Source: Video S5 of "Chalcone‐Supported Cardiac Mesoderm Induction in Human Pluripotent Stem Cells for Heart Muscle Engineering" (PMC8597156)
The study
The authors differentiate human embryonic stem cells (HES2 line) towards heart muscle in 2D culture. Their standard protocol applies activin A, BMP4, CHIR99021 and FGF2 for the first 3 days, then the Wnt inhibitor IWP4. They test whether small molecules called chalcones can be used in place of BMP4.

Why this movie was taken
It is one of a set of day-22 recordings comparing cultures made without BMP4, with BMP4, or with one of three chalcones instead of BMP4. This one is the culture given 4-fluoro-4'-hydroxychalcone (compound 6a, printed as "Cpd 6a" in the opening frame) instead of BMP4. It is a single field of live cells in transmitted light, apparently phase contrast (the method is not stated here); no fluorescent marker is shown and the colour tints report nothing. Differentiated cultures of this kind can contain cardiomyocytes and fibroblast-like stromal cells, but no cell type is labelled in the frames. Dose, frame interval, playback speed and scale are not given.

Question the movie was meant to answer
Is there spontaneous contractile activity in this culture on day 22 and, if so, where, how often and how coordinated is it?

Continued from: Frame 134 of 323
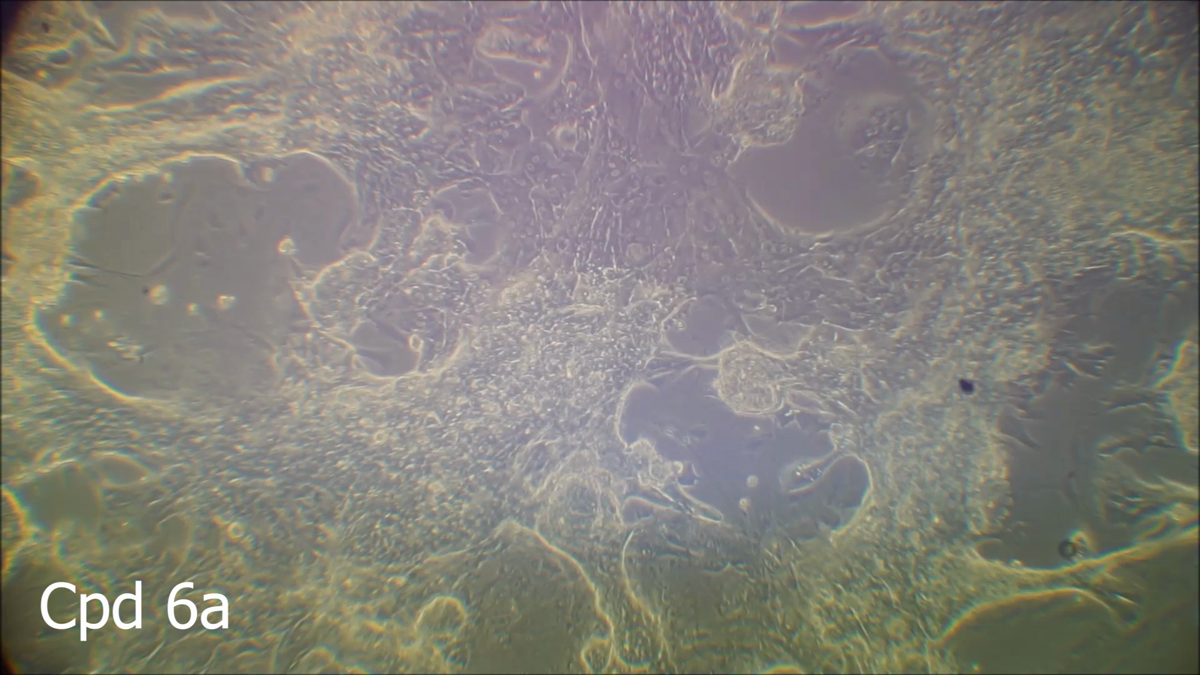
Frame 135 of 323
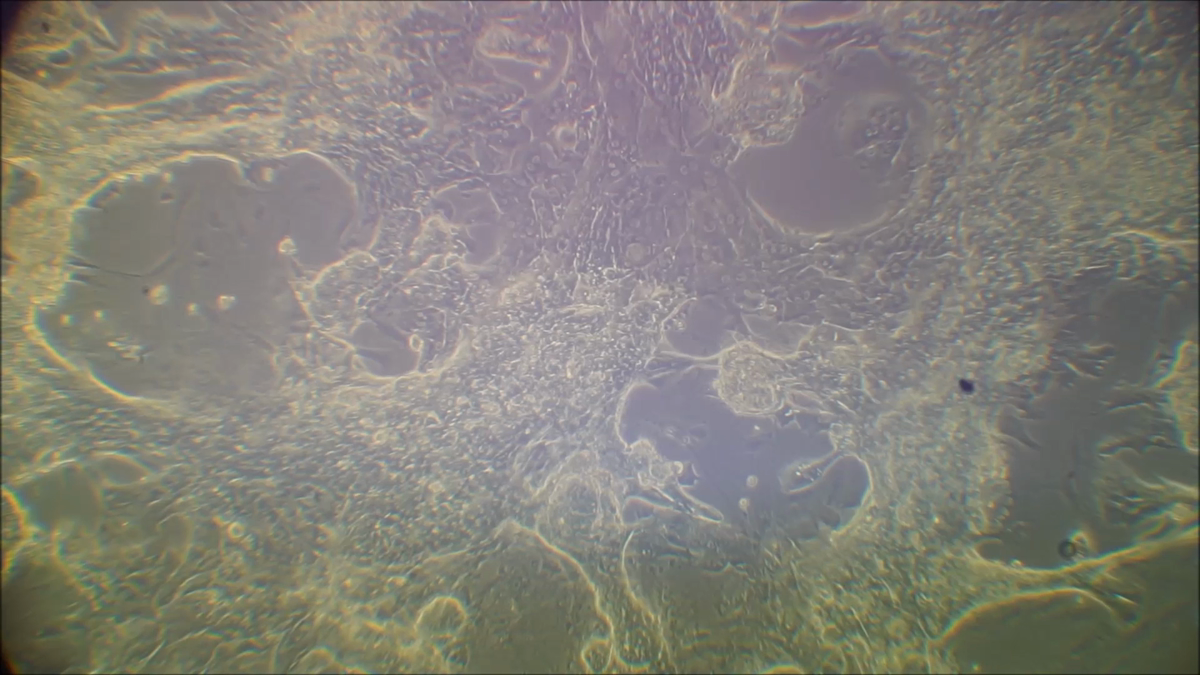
The tissue stays at rest across this single frame step, with no sign of a new beat starting. The lower-left margin of the large opening, which moved in the probable twitch, keeps its distance from the rounded cells inside. Below it, the ring-shaped cell and the borders of the small openings also hold their positions.

The only large change is that the title disappears, uncovering curved, elongated cells beside another open area near the lower-left corner. These cells were hidden rather than newly formed or moved. Their spindle shape and alignment along the margin would suit stromal cells under tension, but shape cannot exclude cardiomyocytes. The crisper texture again falls on the 30-frame compression cycle.

One step adds almost nothing about rhythm: cardiomyocytes between depolarisations would look just like this. The newly exposed tissue lies close to where slight movement appeared at frame 81, so it gives another place to look for a repeat.

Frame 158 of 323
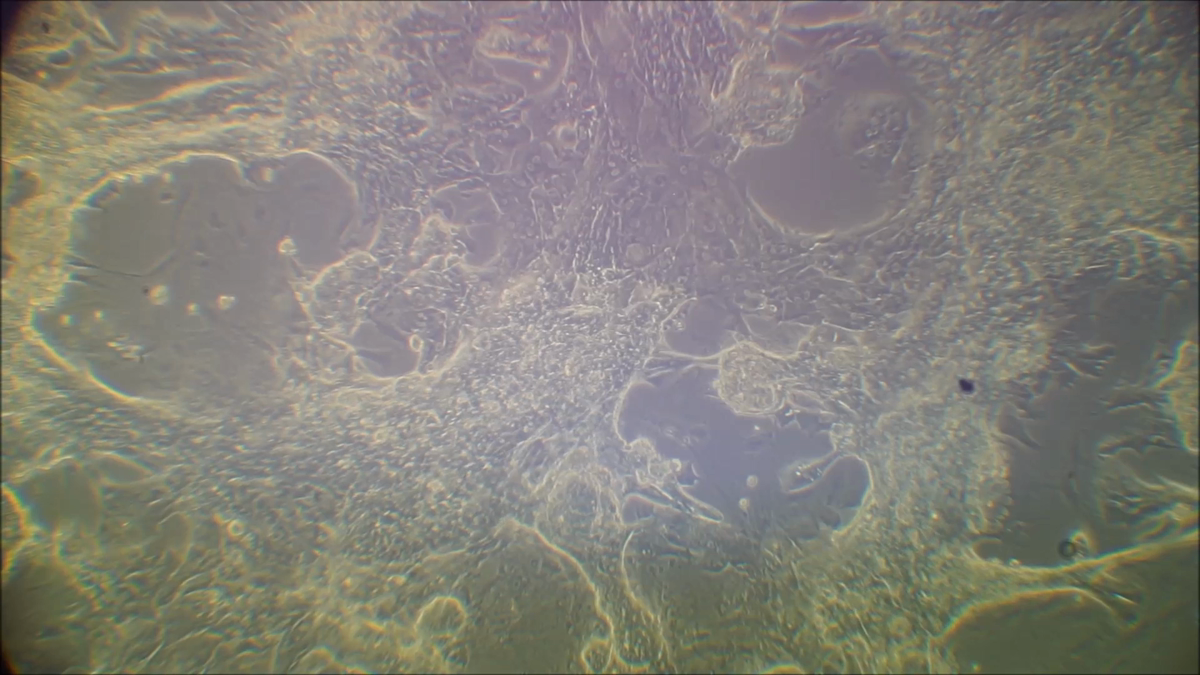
The tissue rests until about frame 153 and then contracts again, reaching about two thirds of full displacement by frame 158. The dense central sheet pulls away from the central opening toward the cell-packed cluster, the left margin of the large opening moves outward, and tissue near the top edge and in the lower right shifts as well, while the rounded cells stay put.

The same places move in the same directions as in the previous contraction, so the same coupled muscle network is probably firing again. Regions far apart again reach half their shortening within a few frames of each other. That is fast enough for electrical spread between cardiomyocytes, though the movement alone cannot show an action potential.

This onset comes about 80 frames after the last. If playback is real time at 30 frames per second, that is one beat about every 2.6 seconds, or 23 per minute.

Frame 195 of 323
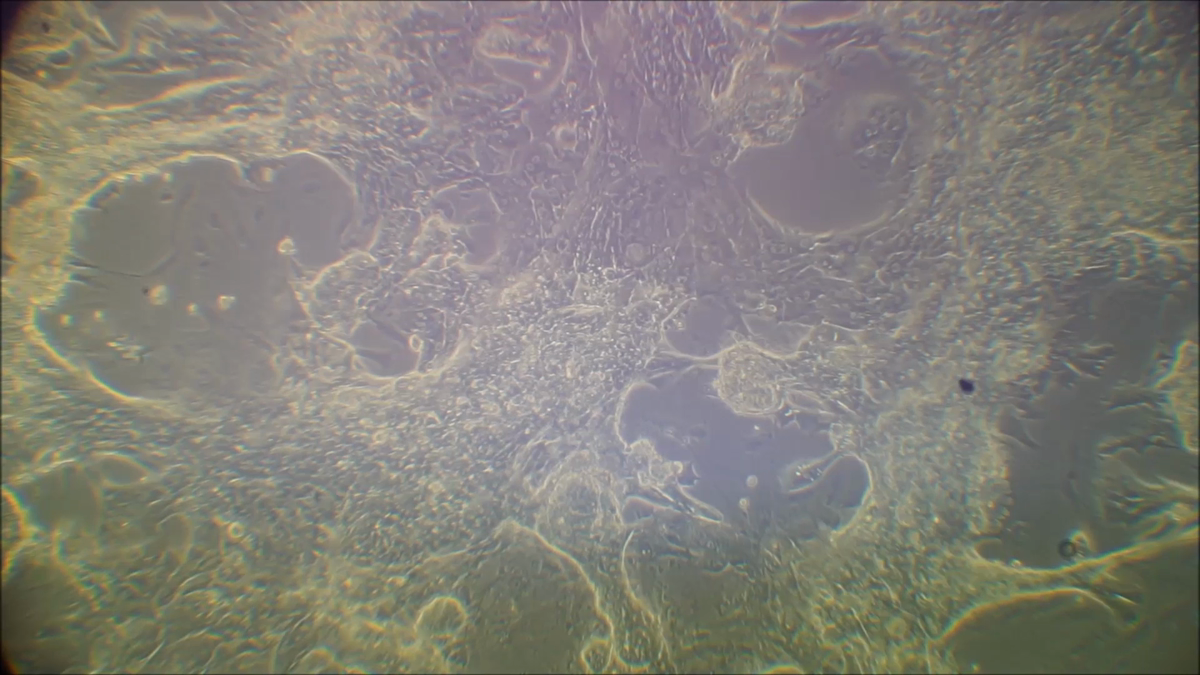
The tissue completes its shortening, holds, relaxes and returns to rest in this interval. Contraction is near its peak from about frame 165 to 175, half of it is lost by frame 183, and the recoil is almost over by frame 187. The dense central sheet and the central opening's left edge, the left margin of the large opening, the top edge and the lower-right tissue all recoil within a few frames of one another. The small lens-shaped opening near the lower-left corner, drawn longer during the beat, rounds up again.

Half-maximal shortening lasts about 26 frames, close to the previous beat. A repeatable contraction length and coordinated release make spontaneously beating cardiomyocytes the best explanation, although no marker confirms their identity. Recoil starts together in distant places, so the regions probably share the timing of their electrical activity rather than each pacing itself.

The crisper texture at frame 195 is the compression refresh. If the spacing holds, another beat should begin around frames 230 to 240.

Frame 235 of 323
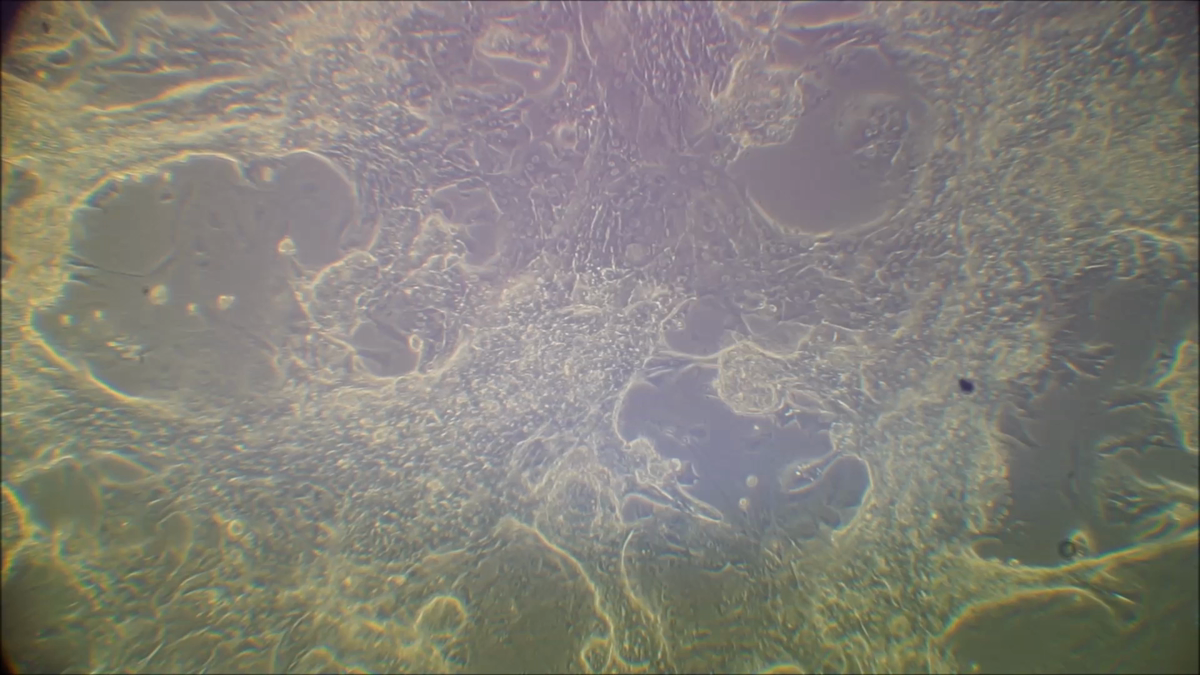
The tissue stays at rest until about frame 229 and then contracts again, as predicted from the spacing, reaching about three quarters of full displacement by frame 235. The dense central sheet again moves furthest, with the central opening's left edge; the left margin of the large opening moves outward, and the top edge and lower-right tissue follow the same course as before. The rounded cells stay put.

The last three onsets are 79 and 77 frames apart, a slow, regular rhythm of about 23 beats per minute if playback is real time at 30 frames per second. Such regularity, shared by separate contracting areas, suggests that one pacemaking group, probably of cardiomyocytes, sets the timing and gap junctions carry it. Tissue at the right-hand side tends to move one or two frames before the average, as in the two preceding beats, so the impulse could enter from that side. That is only a hint, because video compression limits timing at this scale.

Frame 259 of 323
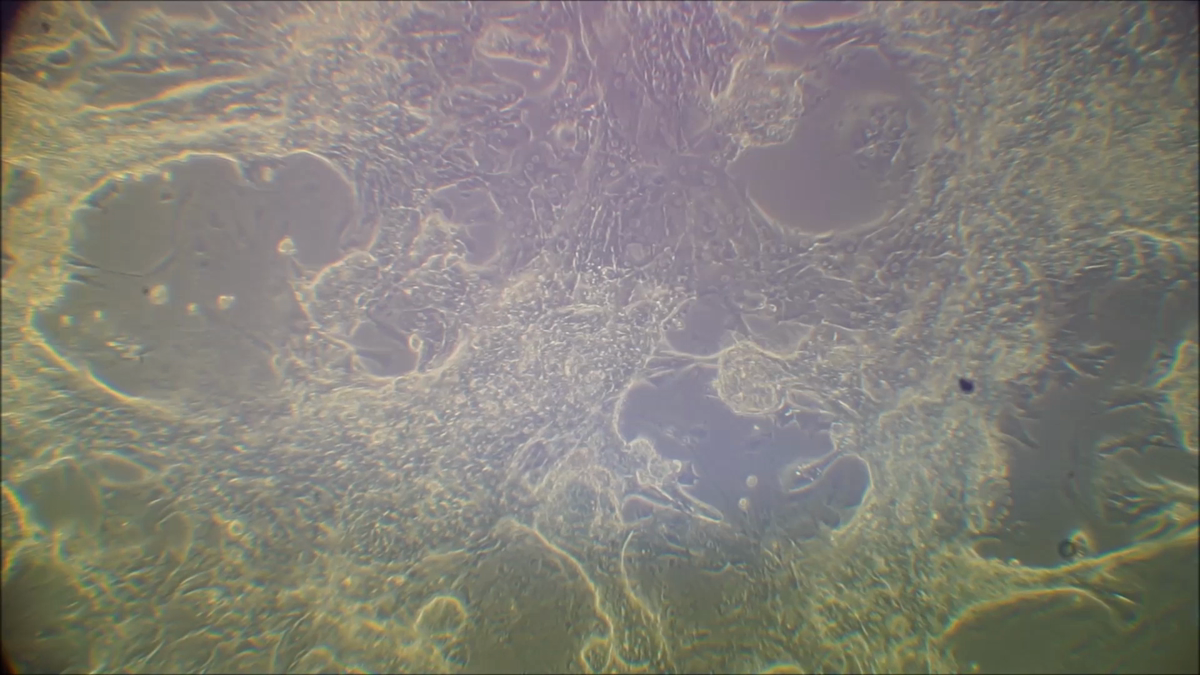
The tissue reaches peak contraction near frame 245 and is still relaxing when the interval ends. Displacement begins to fall after about frame 250, yet roughly six tenths of it remains at frame 259. The dense central sheet, the left margin of the large opening, the top edge and the lower-right tissue are all still drawn in, and the ring-shaped cell near the lower-left corner is also away from its resting place. The rounded cells stay still.

The slow early decline resembles the previous beats, in which a long hold came before a fast release. Cytosolic calcium is probably falling while enough cross-bridges remain attached to keep tension.

Central, left, top and lower-right regions all take part, so the beat is coordinated across the field. The cells that move little, such as the looped cell in the cluster and the thin free edge at the right, may be non-contractile or firmly anchored. If the rhythm holds, another beat should begin around frames 305 to 312.

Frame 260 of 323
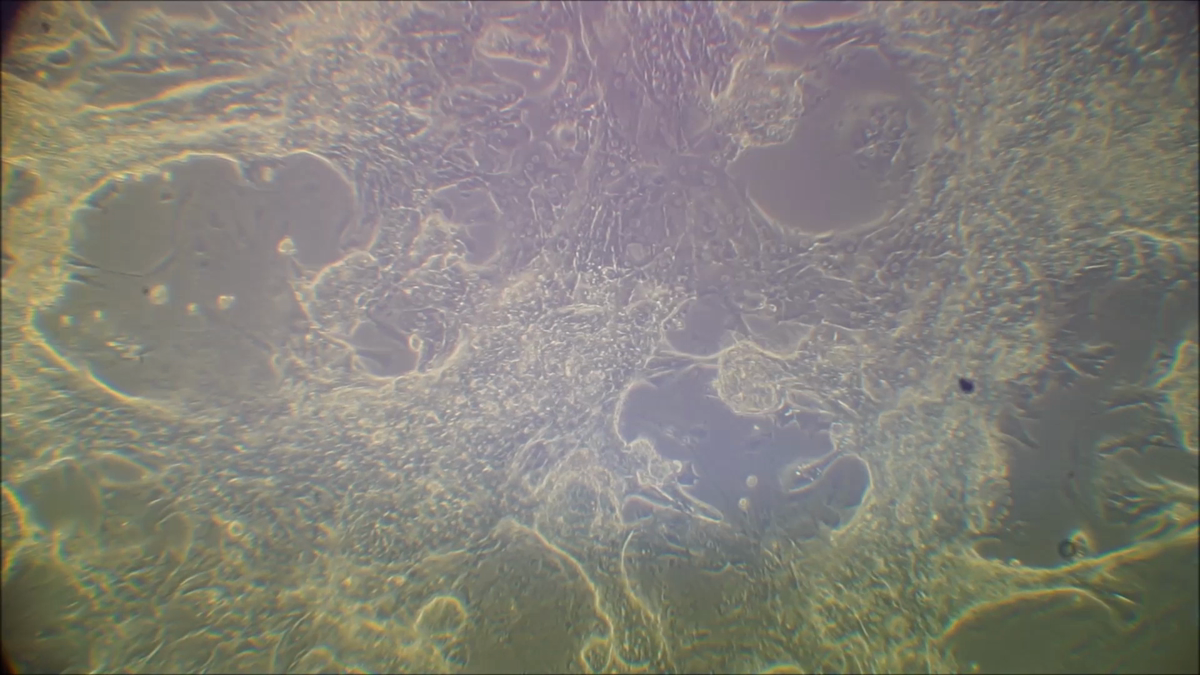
The tissue is in the fast part of its relaxation, and this single frame step catches it passing the halfway point. Remaining displacement drops from about six tenths to about one half. The dense central sheet and the central opening's left edge slide back toward that opening, the left margin of the large opening moves inward, and the ring-shaped cell near the lower-left corner moves back toward its resting place, while the rounded cells stay still.

The release is shared by regions far apart, as expected if coupled cardiomyocytes repolarise and lose calcium at about the same time. Stretched neighbours and matrix probably add elastic recoil. The tissue is not yet in diastole, and no new beat starts here.

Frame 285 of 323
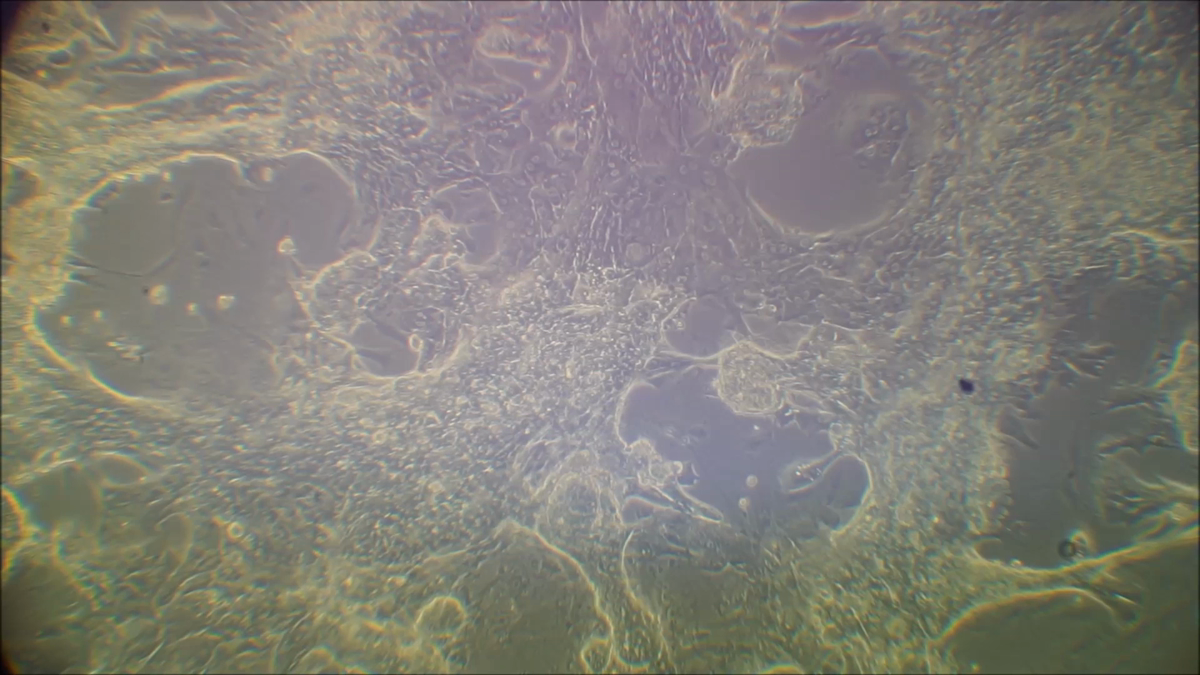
The tissue completes its recoil in the first few frames and then rests. By about frame 263 most of the displacement left at frame 260 has gone, and the rest fades slowly. The dense central sheet, the left margin of the large opening, the top edge and the lower-right tissue come back close to the positions they held before the beat, and the rounded cells keep still throughout. The slight texture change at frame 285 falls on the 30-frame compression cycle and has no common direction of pull.

The release reached its midpoint 77 to 79 frames after the previous one, so relaxation keeps the same slow beat as the onsets. No extra beat has come since, which fits one dominant pacemaking source better than several independent ones. If these are cardiomyocytes, calcium is now probably low and the membrane is drifting toward threshold. A further contraction is expected around frames 305 to 312.

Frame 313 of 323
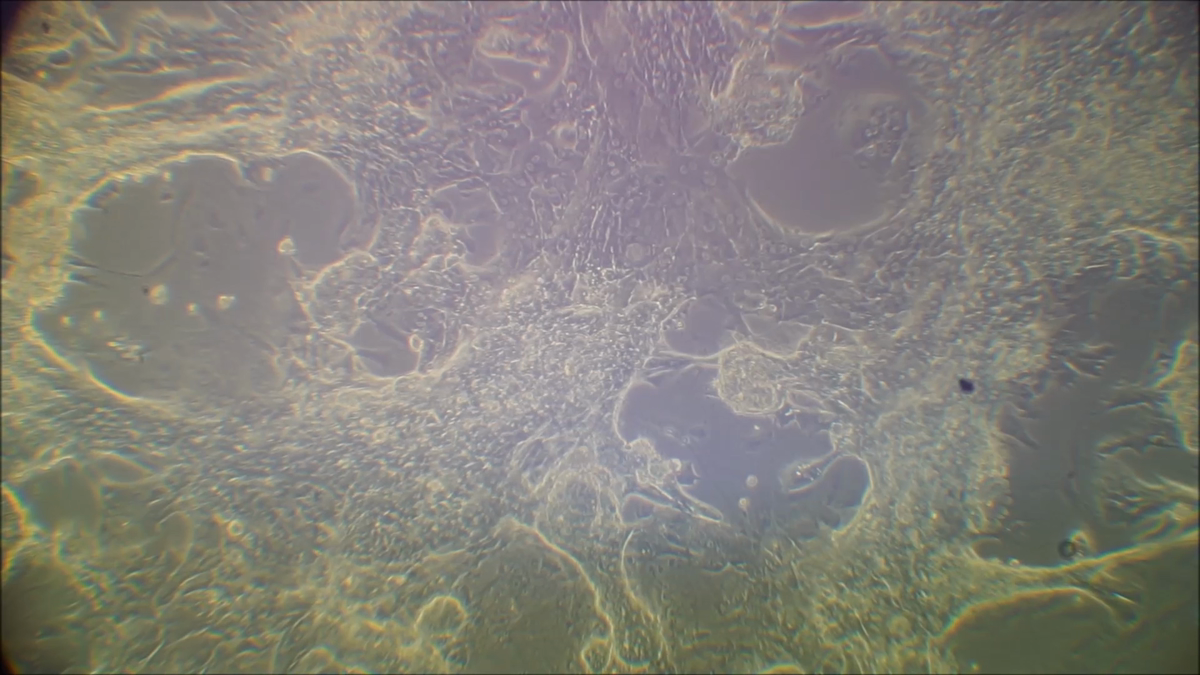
The tissue rests until about frame 308 and then contracts again, on the predicted time, reaching about two thirds of full displacement by frame 313. The dense central sheet and the central opening's left edge pull toward the cell-packed cluster, the left margin of the large opening moves outward, the top edge and lower-right tissue draw in, and the ring-shaped cell near the lower-left corner is carried along. The small lens-shaped opening lengthens again. The rounded cells stay put.

Four onsets, 77 to 79 frames apart, support a slow, regular rhythm of about 23 beats per minute if playback is real time at 30 frames per second. One dominant pacemaking group probably sets the timing for a network of coupled cardiomyocytes. The movement is shared by central, left, top and lower-right areas, so the beat is coordinated across most of the field, while the open areas and some loosely attached or thin cells do not move.

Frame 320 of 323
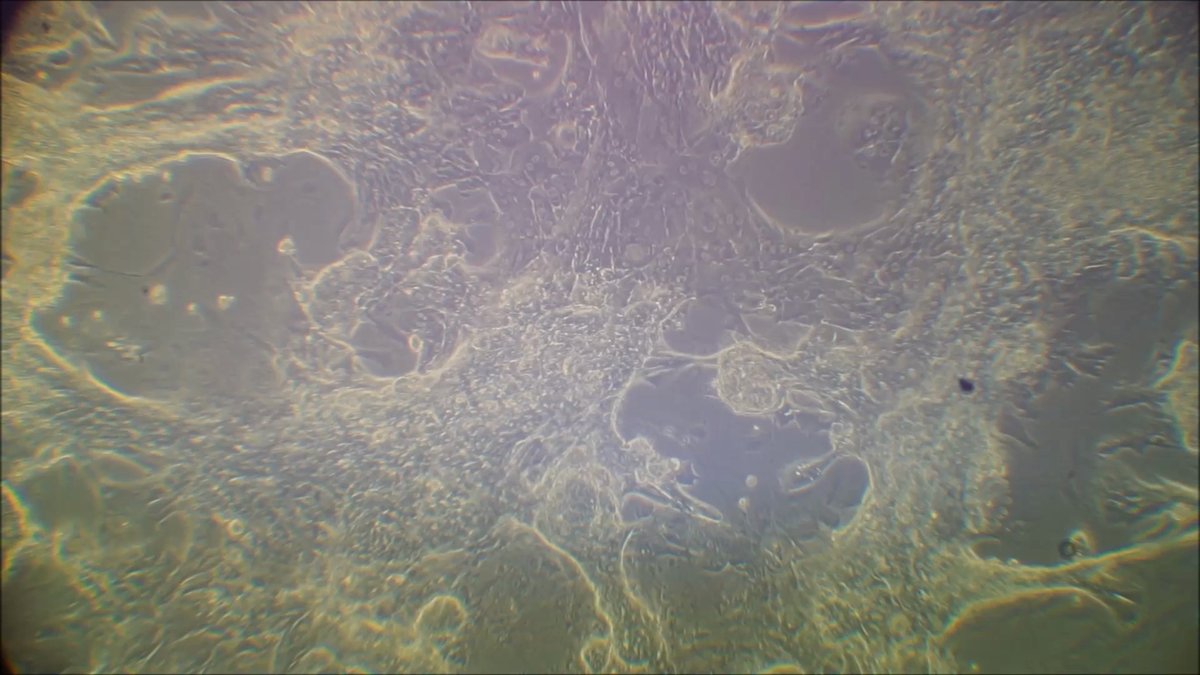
The tissue finishes shortening and holds near peak contraction. Full displacement is reached by about frame 316 and is kept at frame 320, with the dense central sheet, the left margin of the large opening, the top edge and the lower-right tissue all fully drawn in. No recoil has started, and the rounded cells stay still.

This timing matches the earlier beats, which stayed shortened for 26 to 28 frames before their fast release; only about a dozen have passed here. If these are cardiomyocytes, calcium is probably still raised and cross-bridges remain attached.

Altogether the culture beats spontaneously and regularly, at about 23 per minute if playback is real time at 30 frames per second, with wide parts of the sheet contracting together. Without markers the cells cannot be named with certainty, and one field cannot say how well compound 6a replaces BMP4.

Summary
At day 22 this culture behaves as a slowly but regularly beating sheet, probably of coupled immature cardiomyocytes mixed with passive cells. In such cells, known from other work, the membrane drifts to threshold, calcium enters and releases more from stores, and sarcomeres shorten; clearing the calcium then lets them relax. The recording opens during a contraction that relaxes by about frame 15. Further contractions begin near frames 75, 154, 231 and 309. The first three of these relax halfway near frames 104, 183 and 260; the last is still held at the end. Onsets are 77 to 79 frames apart, or about 2.6 seconds if playback is real time at 30 frames per second. Shortening takes about 8 frames, is held and eased slowly, and then releases fast, lasting 26 to 28 frames at half height. Between beats the tissue returns close to the same place, without lasting creep.

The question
Yes: spontaneous contraction is present. The movie shows three complete beats, one relaxation at the start and one contraction at the end. The rhythm is slow and regular, about 23 beats per minute on the same playback assumption; the first two relaxations were 91 frames apart, so the opening interval may have been a little longer. Movement is largest in the dense central sheet, at about 0.5% of the field width, and is also clear at the left margin of the large opening, the top edge and the lower right. About half of the textured tissue moves measurably, while the rounded cells in the large opening stay still. Most moving areas reach half their shortening within about three to five frames of each other, and the same places move the same way in every beat, so the beating is coordinated across the field. In the recording made without BMP4, the field holds only sparse cells and shows no local movement, apart from a shift of the whole picture near the end. Cell identity and compound 6a's equivalence to BMP4 cannot be judged from one field.

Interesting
First, several separate places draw inward at nearly the same time, including a band between the cell-packed cluster and the central opening and another patch in the lower right, while margins between them are stretched. This suggests several contractile patches under shared electrical timing. Confidence is high for the shared timing and moderate for several sources, since movement alone cannot fully separate electrical spread from drag. Calcium or voltage imaging of this field, with and without a gap-junction blocker, would test it, followed by staining for cardiac troponin T, vimentin and connexin 43.

Second, tissue on the right side tends to move one or two frames before the average in each of the three complete beats. The impulse may enter from there. Confidence is low, because video compression limits timing at this scale. High-speed voltage mapping would settle it.

Third, each contraction is long, near 0.9 seconds at half height if playback is real time at 30 frames per second, and the rate is low. Slow calcium removal, long action potentials, cooling on the stage or firm attachment to rigid plastic could each contribute; in other stem-cell-derived cardiomyocyte sheets, rigid surfaces go with prolonged, locally variable contraction even where action potentials are alike (PMC9299844). Confidence is moderate for the duration and low for the cause. Recording at 37 °C with calcium imaging, then on a soft gel or after isoproterenol, would separate these.

